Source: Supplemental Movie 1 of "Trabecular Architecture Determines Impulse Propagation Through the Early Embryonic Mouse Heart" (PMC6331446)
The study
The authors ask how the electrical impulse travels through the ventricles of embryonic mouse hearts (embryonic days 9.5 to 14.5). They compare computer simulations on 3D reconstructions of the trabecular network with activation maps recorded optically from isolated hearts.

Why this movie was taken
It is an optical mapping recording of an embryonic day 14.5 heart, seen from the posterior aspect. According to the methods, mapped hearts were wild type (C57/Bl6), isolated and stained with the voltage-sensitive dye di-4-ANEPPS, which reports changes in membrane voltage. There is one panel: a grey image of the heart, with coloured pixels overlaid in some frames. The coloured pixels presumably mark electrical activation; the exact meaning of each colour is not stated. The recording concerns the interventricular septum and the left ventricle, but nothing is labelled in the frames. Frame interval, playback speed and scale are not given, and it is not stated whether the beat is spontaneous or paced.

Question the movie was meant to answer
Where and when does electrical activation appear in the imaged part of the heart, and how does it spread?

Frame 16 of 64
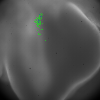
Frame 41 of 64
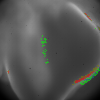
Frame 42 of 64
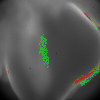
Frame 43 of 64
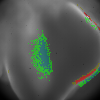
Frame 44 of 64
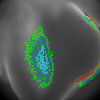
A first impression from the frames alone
The late septal strip starts about where the early basal patch ended, on the same line, after a long silence. Seen: the early patch lengthens apically along the septal edge and clears by 19. The strip returning from 37 lies on the same edge, and by 41 its basal end is close to the earlier patch's apical end. No wall-edge pairs accompany the early patch in frames 15-19, so the motion that clouds later frames is not evident then. Inference: the two marks may be successive parts of one conduction axis, with slow atrioventricular junction or His tissue first and bundle or septal muscle later. The silence would then be slow conduction, or passage through tissue too deep or thin to register. Coincidence along a brightness boundary is the main alternative.

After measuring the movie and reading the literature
Conduction branch lights before the heart septum
In one beat of one embryonic mouse heart a faint strip at the top of the septum lights briefly, goes dark, and about 20 frames later the muscle lights from mid-septum, which the authors already explain as the left bundle branch firing before the muscle.

What cannot be tested comes first. This is one beat of one heart, drawn as thresholded colours over a frozen image. There is no electrogram, marker, raw trace or second mapped beat.

The observation holds. A basal patch appears on the septal edge in frame 13, grows to 70 pixels by frame 17 while extending away from the base, and is gone by frame 19. The septal box is empty in 29 of 29 quiet frames, and none of 1000 equally steep pixels on the right of the image lights with the patch. From frame 37 a strip appears on nearly the same line, its nearest pixels 1-2 pixels from the patch. The lower right wall colours two frames before that strip, so motion may touch the later event.

The interpretation is partly right: two successive parts of a conduction sequence. The authors already say which. Their legend calls the first flash the developing left bundle branch and the second the remaining ventricular muscle, and Figure 5 plots both maps and a septal trace with two upstroke peaks 24 ms apart. His tissue at the top of the patch is not excluded.

What the silence means is inference. At about 1 ms per frame, derived from the authors' interval, the visible front would have to slow from some 40-70 mm/s to under 1 mm/s over the last pixel or two. A hidden path through distal bundle or trabeculae, plus a delay into muscle, fits better. Later the muscle wave relights 64 of 95 patch pixels, the lower ones first, and among 157 equal-amplitude pixels those nearer the base light and peak later.

Three measurements speak against a strong version of this. The strip lights first at its end beside the patch and then extends apically, as a direct hand-off would. The basal lag is about four frames by onset but only about one by peak, so weak signal crossing threshold late explains much of it. And 24-30 ms is longer than the 2-13 ms seen at adult rabbit Purkinje-muscle junctions.

Similar two-step signals are known: alligator septum gives two maps from one upstroke, and the mouse left bundle branch is insulated until it splits low on the septum. What remains undiscussed in the paper is the abutment of the two marks and the return toward the base, though its second map already plots the latter. Raw traces of several beats at patch, gap and strip would settle it. The main finding is the paper's own, so it scores low.

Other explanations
1. His/AV-junction tissue first, then bundle or muscle (first reader): about 15%. For: basal start; strip begins beside the patch's lower end; Figure 3 shows a posterior His pathway into the septum at this age, in other hearts. Against: the patch runs along the upper septum and the authors call it left bundle branch. No marker separates the two.
2. Atrial contraction or stray atrial light: about 5%. For: precedes the ventricle; no atrial record. Against: 0 of 1000 steep wall pixels lit in frames 13-18, narrow lengthening strip, two upstrokes at one septal pixel.
3. Noise on a brightness edge: under 3%. Against: 0 pixels in 29 of 29 quiet frames, 6 consecutive patch frames. Alignment alone is weak evidence, because both marks follow the same brightness edge.
4. Continuous slow conduction along the visible line: under 5% in that narrow form. For: the strip starts at the near end. Against: speed collapse at a 1-2 px gap. Slow conduction in hidden tissue is not excluded and is part of the main explanation.
5. Wall motion affecting the later strip: cannot be excluded. The right wall colours two frames earlier, with opposite colours on two sides of the rim from frame 39.

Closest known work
Nearest: PMC6331446 (source, opened): same recording, same explanation; nothing is left as a new main finding, only the abutment and the basal return as undiscussed details.
PMC5940360 (alligator, opened): biphasic upstrokes near the septum in 2 of 6 animals give two maps, with electrograms; read as trabecular then compact layer. Same sign, other species and tissue.
PMC10154624 (adult rabbit, opened): double upstrokes at Purkinje-ventricular junctions, delays 2-13 ms. Same principle, shorter delay.
PMC7957598 (mouse, opened): insulated left bundle branch splits low on the septum, regarded as the origin of septal activation. Fits a distal exit; postnatal anatomy, epicardial mapping.
PMC5715694 (review, opened): insulation lets the impulse reach the apex before adjacent muscle fires.
Rentschler 2001, Miquerol 2004 and Sankova 2012 were seen only as citations.

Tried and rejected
Noise test: 0 pixels in 29 of 29 quiet frames. Edge coincidence on walls: 0 of 1000 steep pixels lit. Background drift: uninformative, image frozen. Threshold test of the basal return: direction holds at levels 1 and 2 and in equal-amplitude pixels, but shrinks from about 4 frames by onset to about 1 by peak. My earlier statement that the strip lights at several levels almost together is withdrawn: it starts at rows 39-44 and extends to row 63 over four frames. Matching Figure 5's trace pixel [44,51] to the movie was dropped, as the movie pixel shows only the late event and the figure's traces use a shifted view.

